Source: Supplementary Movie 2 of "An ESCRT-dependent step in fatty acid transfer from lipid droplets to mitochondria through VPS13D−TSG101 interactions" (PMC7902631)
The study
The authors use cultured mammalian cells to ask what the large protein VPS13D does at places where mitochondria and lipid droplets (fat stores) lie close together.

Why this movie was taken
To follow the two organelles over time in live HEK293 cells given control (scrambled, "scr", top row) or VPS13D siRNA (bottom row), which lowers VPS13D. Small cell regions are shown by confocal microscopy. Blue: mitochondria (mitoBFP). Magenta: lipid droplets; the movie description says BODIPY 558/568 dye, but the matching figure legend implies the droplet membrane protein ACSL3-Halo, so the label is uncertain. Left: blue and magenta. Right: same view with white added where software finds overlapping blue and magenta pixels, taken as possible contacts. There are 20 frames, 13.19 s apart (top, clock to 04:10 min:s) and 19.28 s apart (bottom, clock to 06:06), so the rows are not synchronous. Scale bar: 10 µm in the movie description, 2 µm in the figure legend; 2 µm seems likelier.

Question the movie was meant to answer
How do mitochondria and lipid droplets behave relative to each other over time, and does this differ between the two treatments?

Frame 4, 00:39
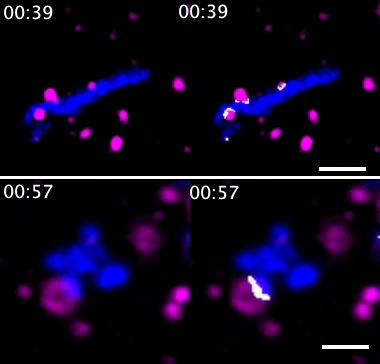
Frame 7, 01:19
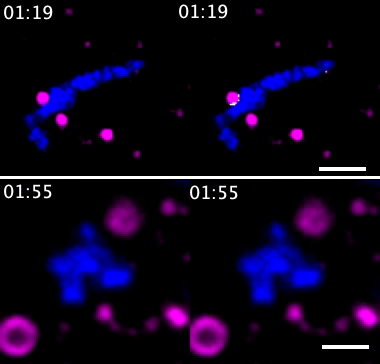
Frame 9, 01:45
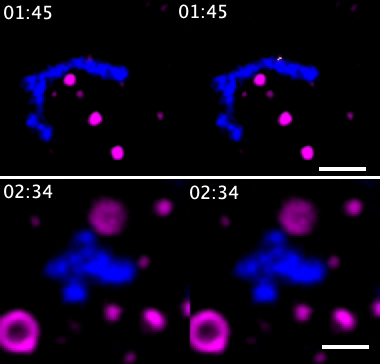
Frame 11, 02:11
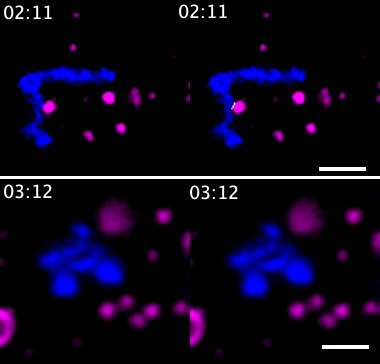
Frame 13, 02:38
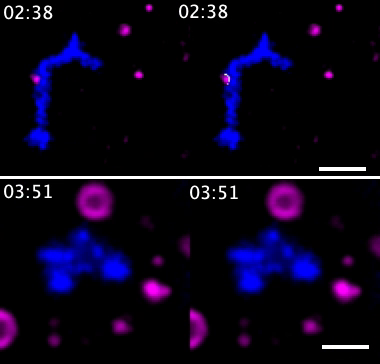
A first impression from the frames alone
A large droplet seems to shuttle back to the same mitochondrial lobe. What looks like one large droplet touches the upper lobe at 01:36, moves off by about a micrometre or more (2 µm bar assumed) until 02:14, touches again at 02:53, backs off by 03:32, and returns just beyond the lobe at 03:51 before leaving for good. The notes treated these as separate brief encounters. Repeated return along a similar path would suit a slack tether, confinement by ER or vimentin, or back-and-forth motor travel on one microtubule. Free diffusion would not favour the same spot. If a leash survives VPS13D loss, depletion might spoil close docking rather than capture. Only three approaches are seen, so chance is possible, and identity across 19 s gaps is inferred.

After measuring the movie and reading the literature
One fat droplet meets the same mitochondrion twice
In one VPS13D-depleted cell, what appears to be a single large fat droplet overlaps a mitochondrial tip, moves about 1.6 µm away, overlaps it again 77 seconds after the first time and then leaves; one episode in one droplet of two is within what chance allows, and repeated reconnection is already published in other cells.

The tests that would show a leash cannot be run here: droplet return rates in control cells, an ER or microtubule marker, fast 3D tracking, and removal of other tethers. What can be examined is one return, by one of two large droplets, in one VPS13D-depleted cell.

That return is largely as described. A large droplet overlaps the upper mitochondrial lobe at 01:36, moves about 1.6 µm away by 02:14, and overlaps again at 02:53. At 03:51 it passes above the lobe without touching at any threshold, and thereafter stays at the top left without further contact. So there are two contacts, not three. The second is weaker: it disappears under the strictest of four mitochondrial thresholds, and the droplet, by then a filled disc rather than a ring, has shifted in depth. It may be overlap in projection rather than membrane contact. Identity across 19 s gaps is inferred, though only one droplet of that size is there in each frame.

Neighbouring droplets do not share the movement, so drift is unlikely. The droplet's first twelve positions lie near one line, and its steps are more aligned than shuffled walks (p = 0.008-0.054 by window). That would suit back-and-forth travel along a microtubule. However, the test was chosen after seeing the track, positional linearity is not significant in windows starting at frame 5 or 6, frame 13 departs from the line, and neither the other large droplet nor the small neighbour shows it: one of three tracks.

Confinement, as a leash would give, appears in windows that contain the returns (p about 0.01-0.05) and disappears when the track is extended to frame 15 (p = 0.28-0.50). Simple simulated motion beside the mitochondrion gives departure and recontact in 16% of runs, and motion on a line in 23-45%. The second large droplet did not come back. A chance second meeting therefore suffices, and a tether is neither shown nor excluded.

The paper reports shorter contacts after depletion and prints this cell in Fig. 5j, including the first contact and departure but not the return at about 173 s. I found no rule for interrupted contacts in the passages read, so any effect on Fig. 5i is unknown. Supplementary Fig. 6 contains no time series. Repeated reconnection of single droplets with mitochondria is already described and plotted in starved HeLa cells (PMC10582609). What is left as new is a single instance in a VPS13D-depleted HEK293 cell; whether depletion matters to it is untested.

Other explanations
1. Slack tether, ER or vimentin cage surviving VPS13D loss (about 13%). For: radius of gyration is low in frames 5-12 (p = 0.013), 5-13 (0.008) and 6-13 (0.024), and MSD over frames 4-13 does not grow steadily. Against: those windows were chosen to contain the returns; frames 5-15 give p = 0.28 and 1-15 p = 0.50, with rising MSD; the droplet leaves. The needed tests (tether knockdown, ER or filament marker, control tracks) cannot be run here. 
2. The second contact is only a projection or threshold overlap (about 25%, independent of what moves the droplet). For: depth change; overlap lost at threshold 140; authors' rule is pixel colocalization at 50 of 255 in each channel, ratio 50%. Against: blue visibly abuts the droplet and the white label marks it. 
3. A different droplet at the second visit (about 5%). For: 19 s gaps. Against: one droplet of that size there in each frame from 5 to 13, smooth radius trend. 
4. Stage drift or flow (about 2%): contradicted by the neighbours.

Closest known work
Nearest: PMC10582609 (opened). Starved HeLa droplets leave mitochondria, move towards them again, and 'repeated connections' are plotted as distance against time; fast runs are described along microtubules. Same: leave-and-return of single droplets. Different: no VPS13D loss, other cells and dye. Left as new: one such episode in one VPS13D-depleted HEK293 cell. 
PMC4446796 (opened): bidirectional droplet motion on microtubules, more mitochondrial interaction in starvation; no same-site return in passages read. 
PMC7769837 (opened): review of dynamic 'kiss-and-run' versus anchored contacts. 
PMC6389287 (opened): the relative VPS13A restrains droplet motility; not VPS13D, no return to mitochondria in passages read. 
PMC8122965 (opened): restricted, directed and random droplet motion; not about mitochondria. 
PMC7902631 (source, opened): shorter contacts after VPS13D loss; returns not described in passages read.

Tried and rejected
Third contact at 03:51: rejected at all four thresholds. General linear tracks: linear in 1 of 3 tracks only. Confinement: only in windows ending at frame 12 or 13. Reversal statistic (mean cosine of successive steps): no different from random, p = 0.32-0.72. Drift: contradicted. Control-row tracking: not possible at 13 s. Five literature searches.

